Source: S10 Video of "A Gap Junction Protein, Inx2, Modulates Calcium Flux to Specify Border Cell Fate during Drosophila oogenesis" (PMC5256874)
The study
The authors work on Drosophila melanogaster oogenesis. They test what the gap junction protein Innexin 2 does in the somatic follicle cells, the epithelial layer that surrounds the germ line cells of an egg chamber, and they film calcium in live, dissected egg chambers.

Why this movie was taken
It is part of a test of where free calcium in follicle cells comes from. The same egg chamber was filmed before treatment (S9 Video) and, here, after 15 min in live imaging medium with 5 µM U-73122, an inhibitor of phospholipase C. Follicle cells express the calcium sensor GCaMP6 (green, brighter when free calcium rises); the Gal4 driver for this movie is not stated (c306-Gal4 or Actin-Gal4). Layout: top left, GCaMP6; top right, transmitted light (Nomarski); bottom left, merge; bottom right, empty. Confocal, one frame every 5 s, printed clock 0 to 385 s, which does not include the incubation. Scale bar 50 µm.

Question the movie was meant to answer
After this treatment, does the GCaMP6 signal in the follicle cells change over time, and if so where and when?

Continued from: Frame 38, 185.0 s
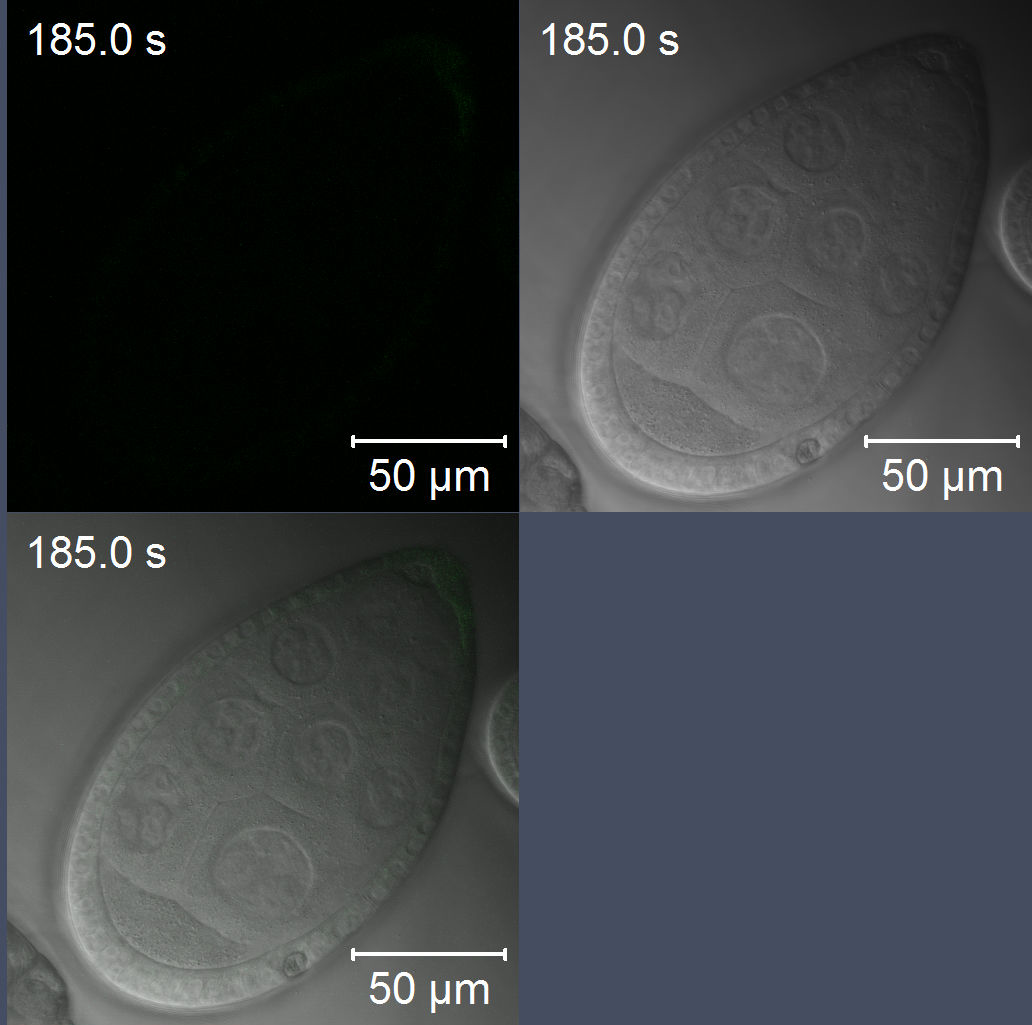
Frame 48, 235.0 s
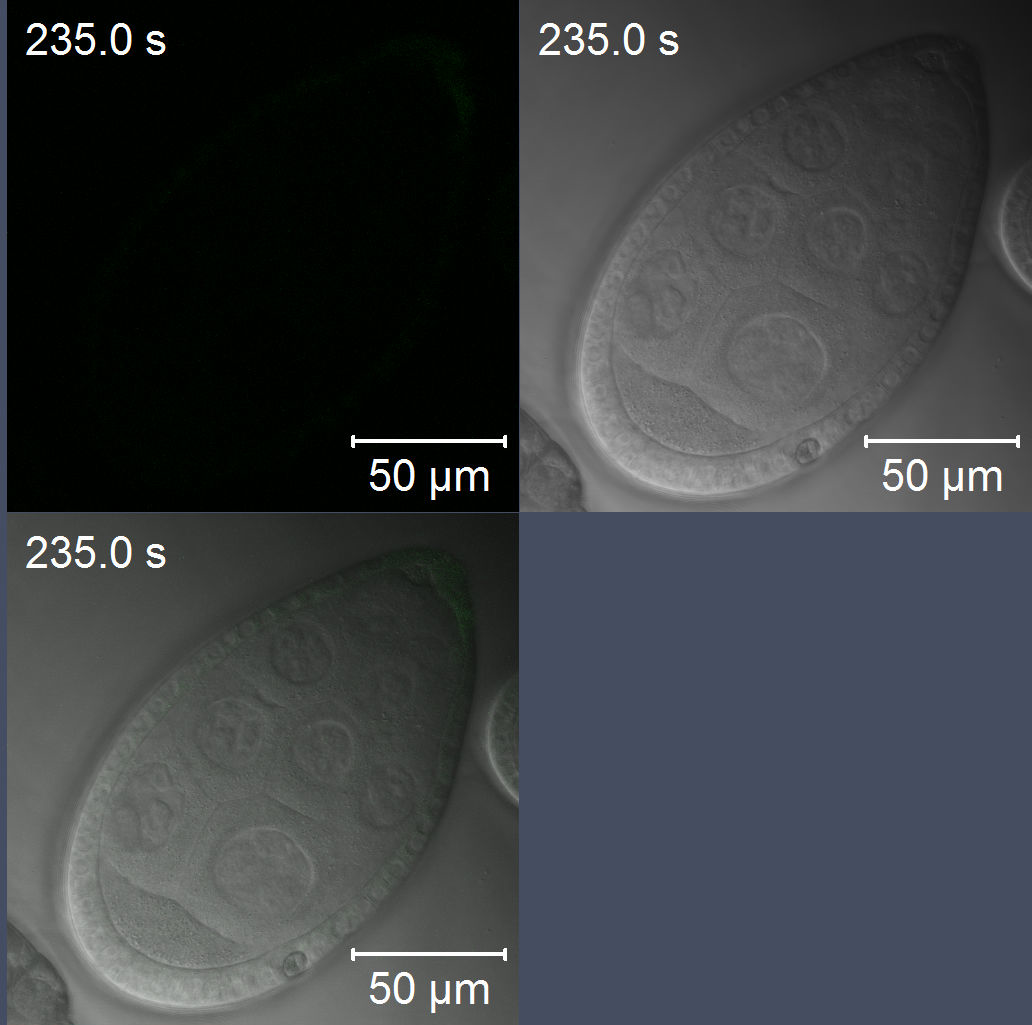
The follicle cells stay quiet from 185 to 235 s: no cell flashes and no wave crosses the layer. GCaMP6 keeps the same overall level at the anterior tip and along the sides, without any single cell standing out. The sensor signal has not faded noticeably either, so bleaching is an unlikely reason for the silence.

In other cells, emptied endoplasmic reticulum stores open calcium entry channels through STIM and Orai, often raising resting calcium. The absence of a clear, widespread sustained rise leans slightly toward stores that are still filled but not triggered, as expected with too little IP3. Entry could be too small to detect, however, or U-73122 could impair it, as reported in fibroblasts and neutrophils (PMC1888687).

In the germline, the nurse cell nucleus near the oocyte stays lobed, while its lobes become smoother and more elongated. The follicular layer beside it hardly changes, so this is more likely a slow shape change or turning of the nucleus than focal drift of the whole chamber.

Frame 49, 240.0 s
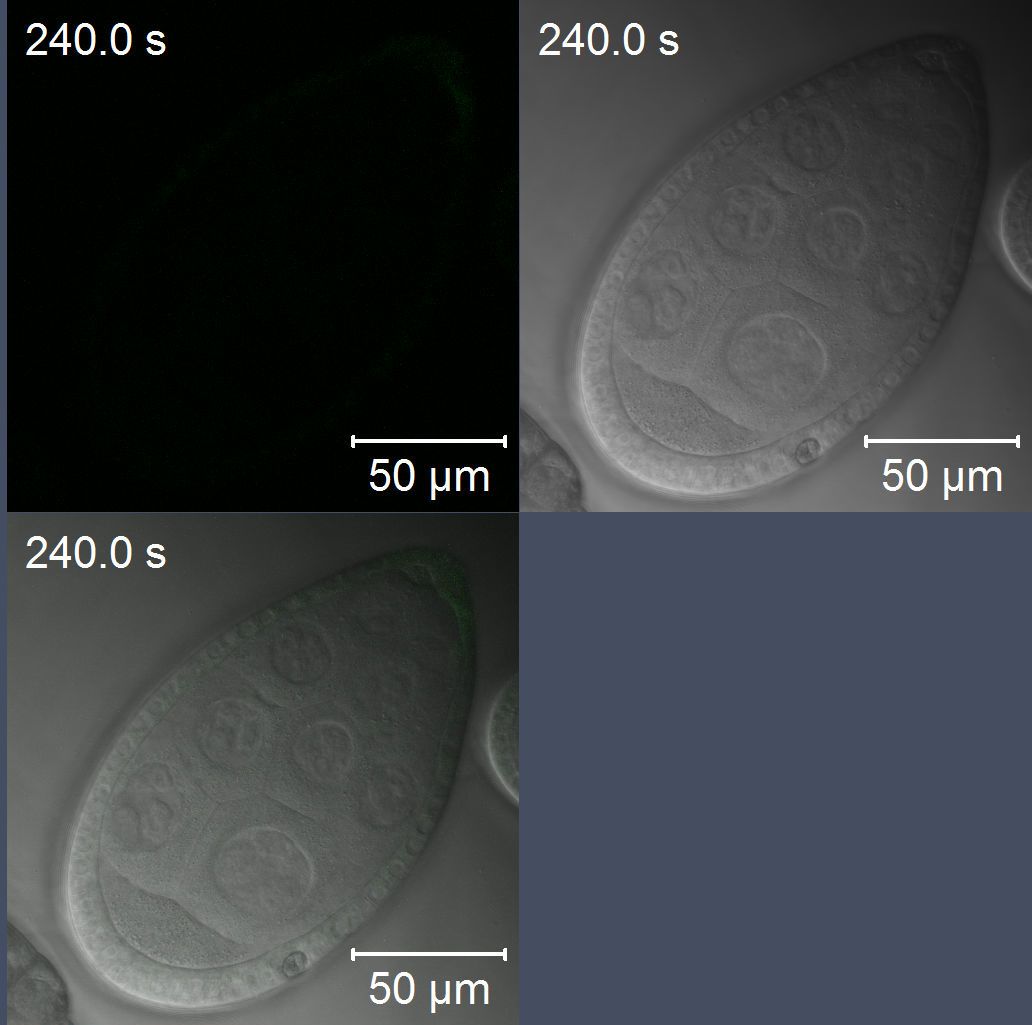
The follicle cells do not visibly change between 235 and 240 s. GCaMP6 stays faint at the anterior tip and fainter in the cells along the nurse cells, with differences no larger than frame-to-frame flicker. No cell starts a calcium rise, so this step adds only 5 s to the silence.

A steady rise in resting calcium that began during the incubation would look like a constant glow, so the level before treatment matters. Between flashes in S9 Video the anterior cells were brighter than they are now, by roughly 1.6 times above background, while the dim germline background was about the same. A drug-induced rise is therefore not supported, although the two recordings cut slightly different planes and their settings may differ. What the movie supports more firmly is the absence of large, changing calcium signals in the follicle cells in view, as expected if too little IP3 is made to open the endoplasmic reticulum stores. The nurse cell nuclei and oocyte keep their place, so there is no new sign of damage.

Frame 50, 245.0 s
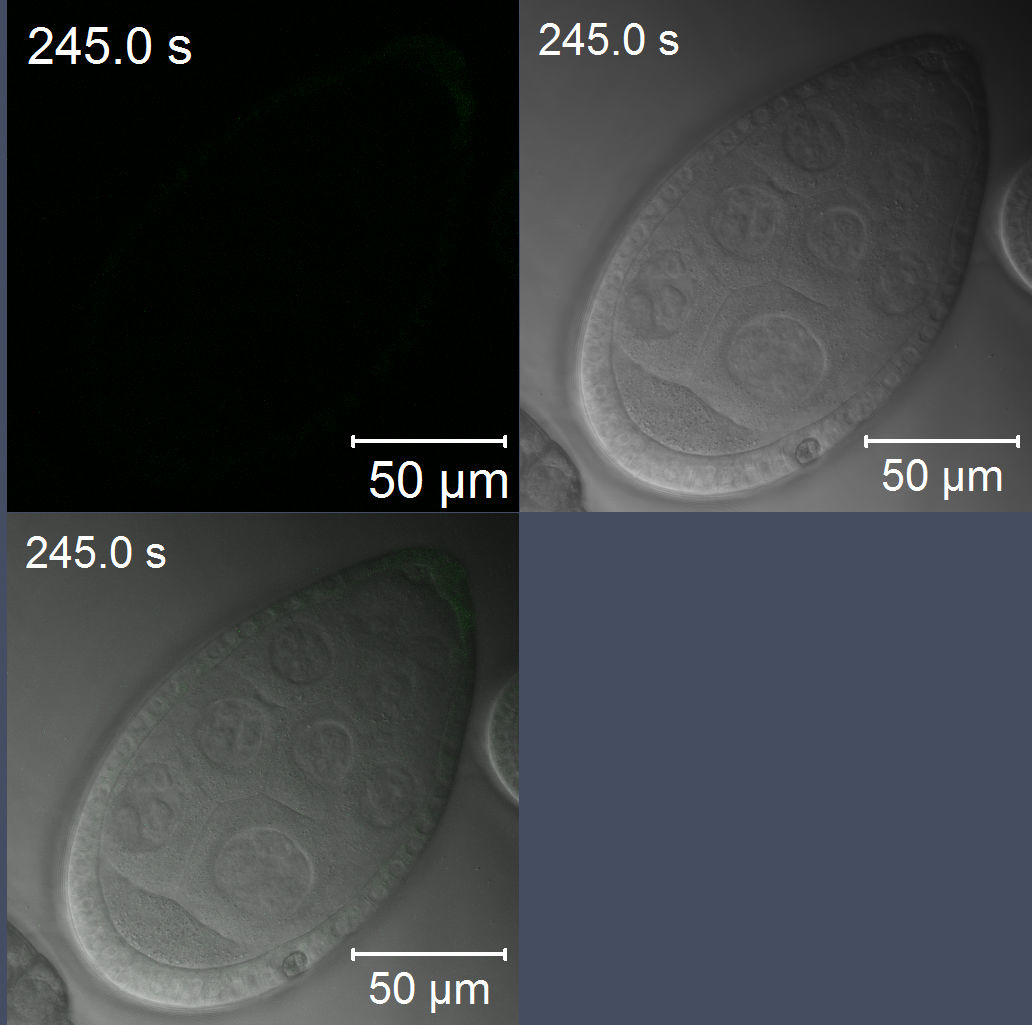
The follicle cells do not visibly change between 240 and 245 s. GCaMP6 stays faint at the anterior tip and fainter in the cells over the nurse cells, and no cell starts a calcium rise or passes one to a neighbour. The step adds only 5 s to the silence, which still fits too little IP3 to open the endoplasmic reticulum stores but does not single out that cause.

A second egg chamber, partly in view beside this one, carries a similarly faint signal along its follicular layer and also shows no flash. Its quiet says little about the drug: the visible arc of the neighbour showed no flash before treatment either (S9 Video), and the faint signal could be partly autofluorescence. The nurse cell nuclei and oocyte keep their form and place.

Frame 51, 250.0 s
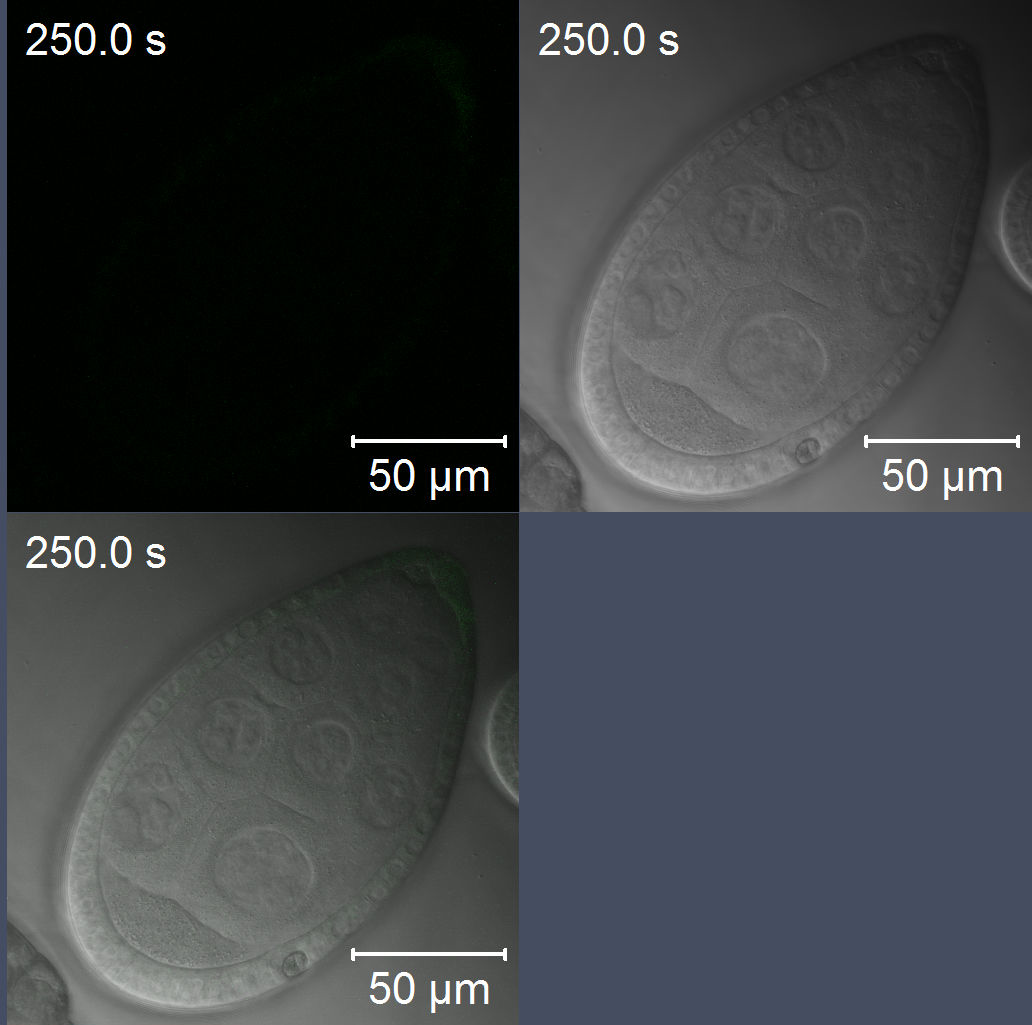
The follicle cells do not visibly change between 245 and 250 s. GCaMP6 stays faint at the anterior tip and barely detectable along the sides, with differences no larger than frame-to-frame flicker. No cell starts a calcium rise, so this step adds only 5 s to a silence that fits too little IP3 but does not single it out.

The dark interior should not be read as a quiet germline. The sensor is expressed in follicle cells, so the nurse cells and oocyte could change their calcium without any GCaMP6 signal. In other work on Drosophila ovaries, gap junctions also couple follicle cells to the germline, so U-73122 might alter signalling there too, but this movie can report only the follicle cell side. The nurse cell nuclei and oocyte keep their form and place.

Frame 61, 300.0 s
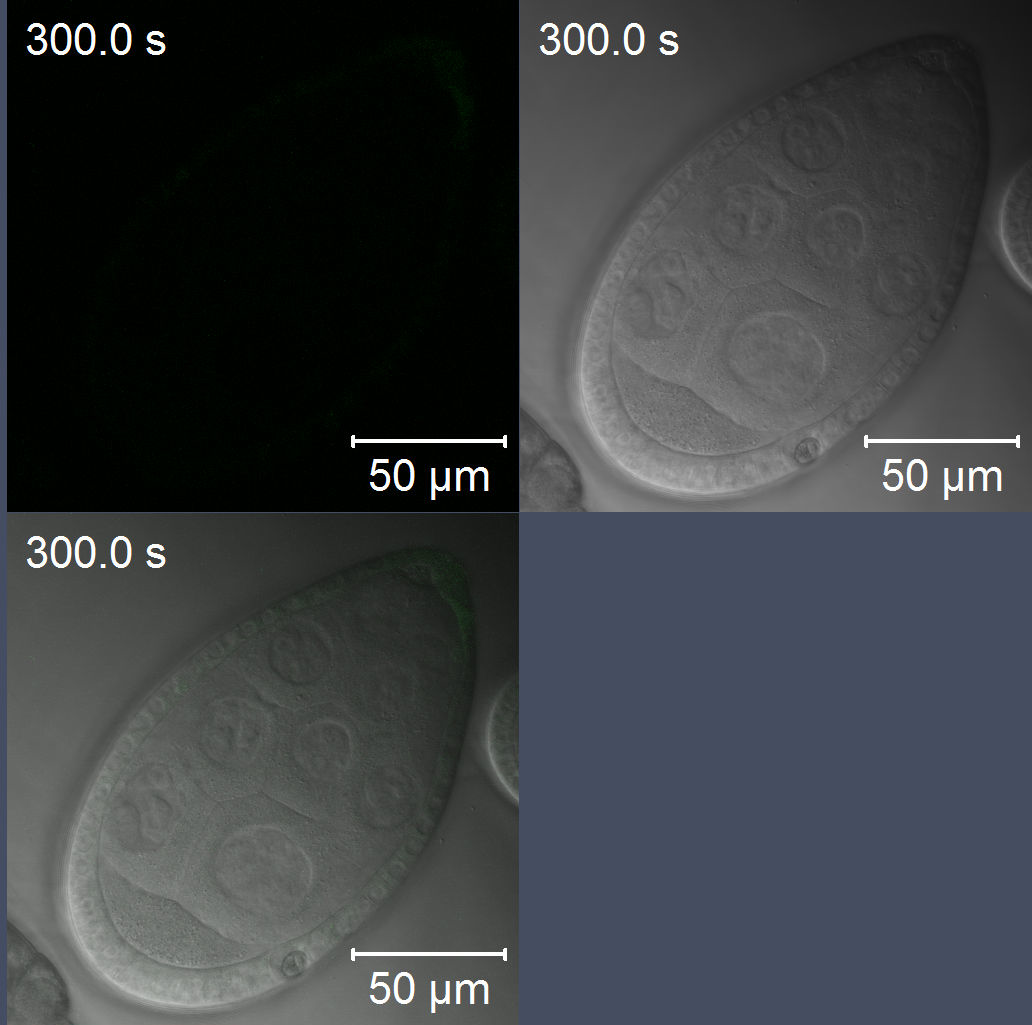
The follicle cells show no calcium flash or wave from 250 to 300 s, so no clear transient has appeared in the cells in view for five minutes. The small patch on the anterior flank facing the neighbouring chamber creeps up again, to roughly a third above its starting level, while the rest of the anterior glow stays flat. The creep takes tens of seconds and does not spread, so a slow local resting rise or a cell moving into the section explains it better than a calcium transient.

The length of the silence now says something about rate. Before treatment (S9 Video) the same chamber showed about three clear episodes in 385 s, so five minutes would be expected to hold two or three, and a blank by chance at that rate has odds of about one in ten. That leans toward reduced activity, as expected if too little IP3 opens the stores, but is not conclusive.

In the germline, the border between nurse cells beside the largest nucleus sharpens, and the nucleus near the oocyte keeps its lobed, smoother outline. The follicular layer stays in the same section, so movement within the nurse cells is the likelier cause.

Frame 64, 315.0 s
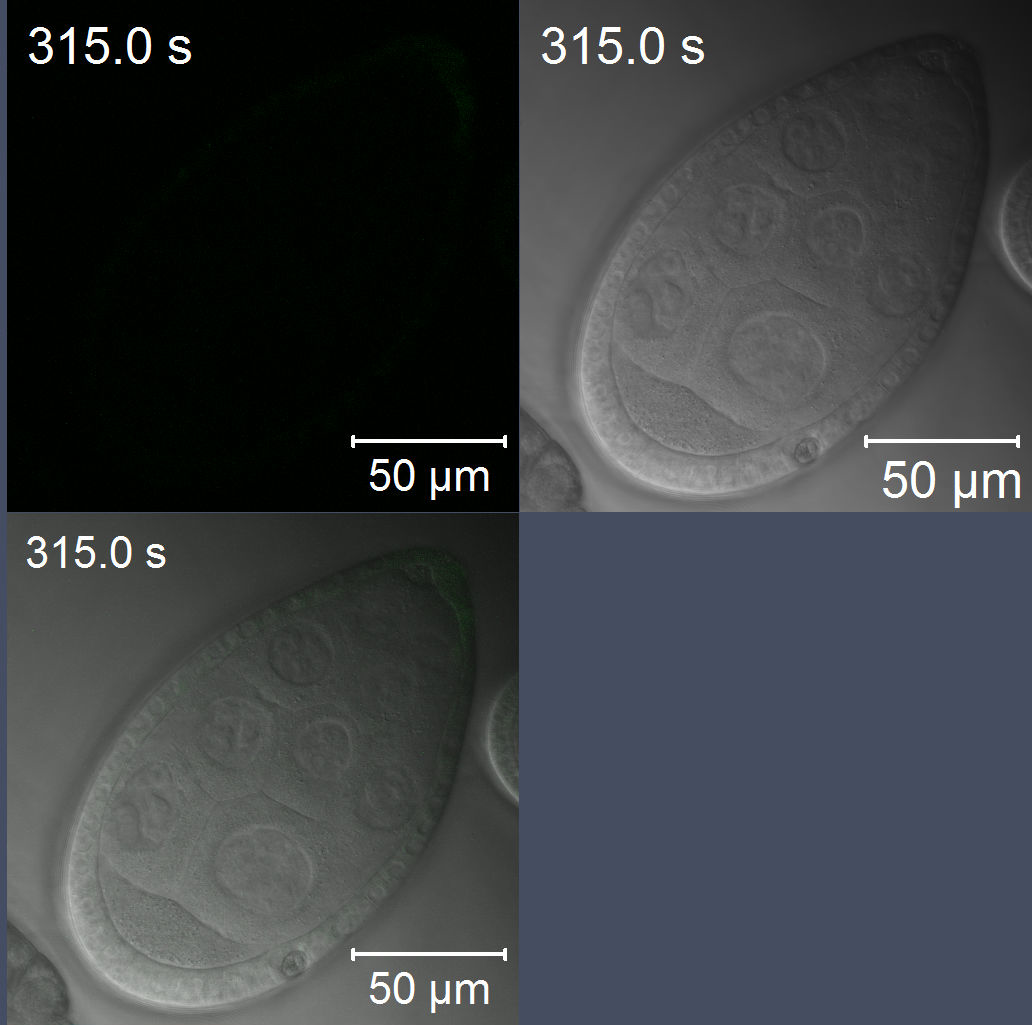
The follicle cells show no calcium flash from 300 to 315 s: GCaMP6 remains faint at the anterior tip and fainter along the sides, and no cell passes a rise to a neighbour. The patch on the anterior flank stays about a third brighter than at the start without becoming a flash, which supports the reading that its slow brightening was not the onset of a transient.

The rate estimate in the last note needs a caveat, because it treated transients as independent. Before treatment the clear flashes all fell in the first half of the recording, and about the last 200 s held none (S9 Video). Activity in this chamber may therefore come in bursts separated by long pauses, which makes the present gap less surprising than that figure implies. The silence still fits too little IP3 to open the endoplasmic reticulum stores, and is longer than any pause recorded before U-73122, but that earlier pause was cut off by the end of the recording. The nurse cell nuclei and oocyte keep their place.

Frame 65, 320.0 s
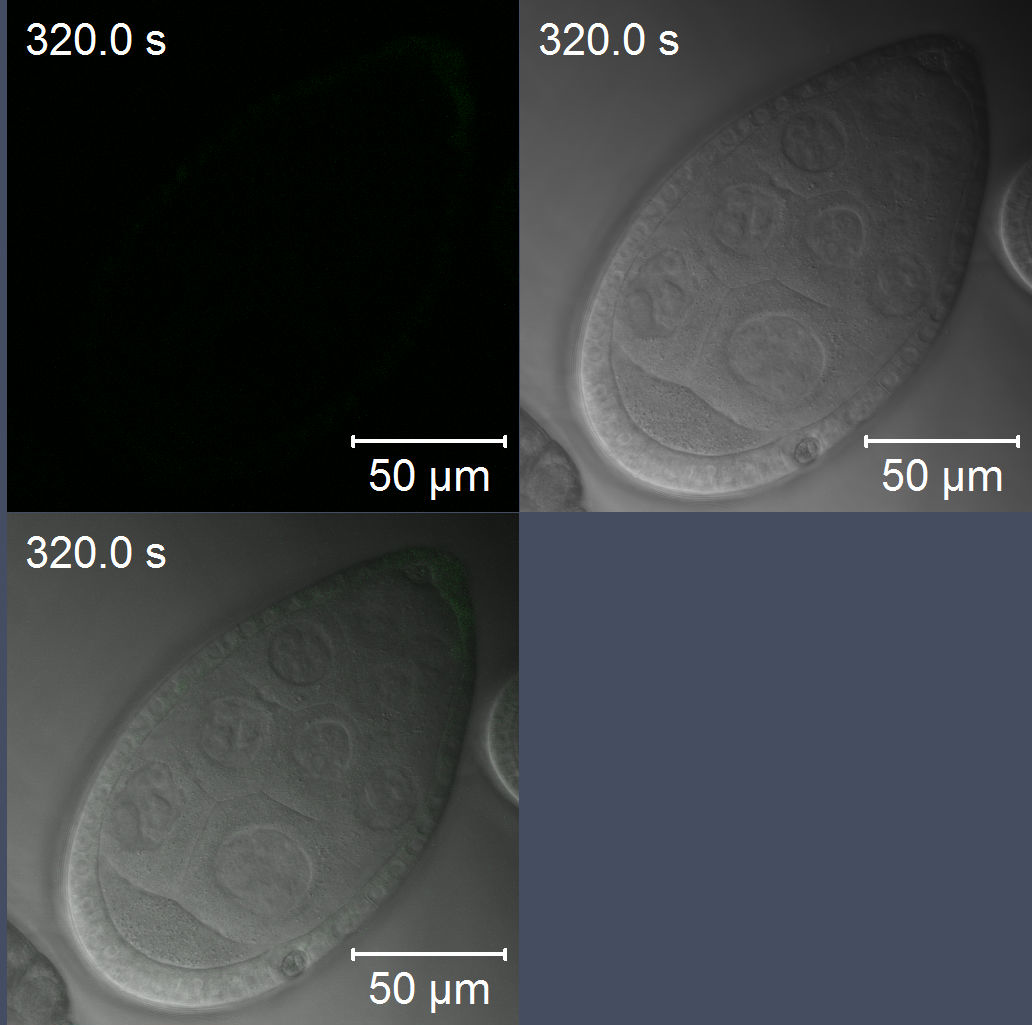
The follicle cells do not visibly change between 315 and 320 s. GCaMP6 stays faint at the anterior tip and barely detectable along the sides, with differences no larger than frame-to-frame flicker, and no cell starts a calcium rise. The step adds only 5 s to a silence that fits too little IP3 to open the endoplasmic reticulum stores.

The intact follicular layer and nurse cell nuclei, which again keep their form and place, show that the chamber has not collapsed, but they do not show that the follicle cells could still release calcium. That would need a positive control, such as a calcium ionophore or a drug that empties the stores directly. A rise in response would show that the sensor works and calcium is available, pointing to a missing trigger. This movie contains no such test.

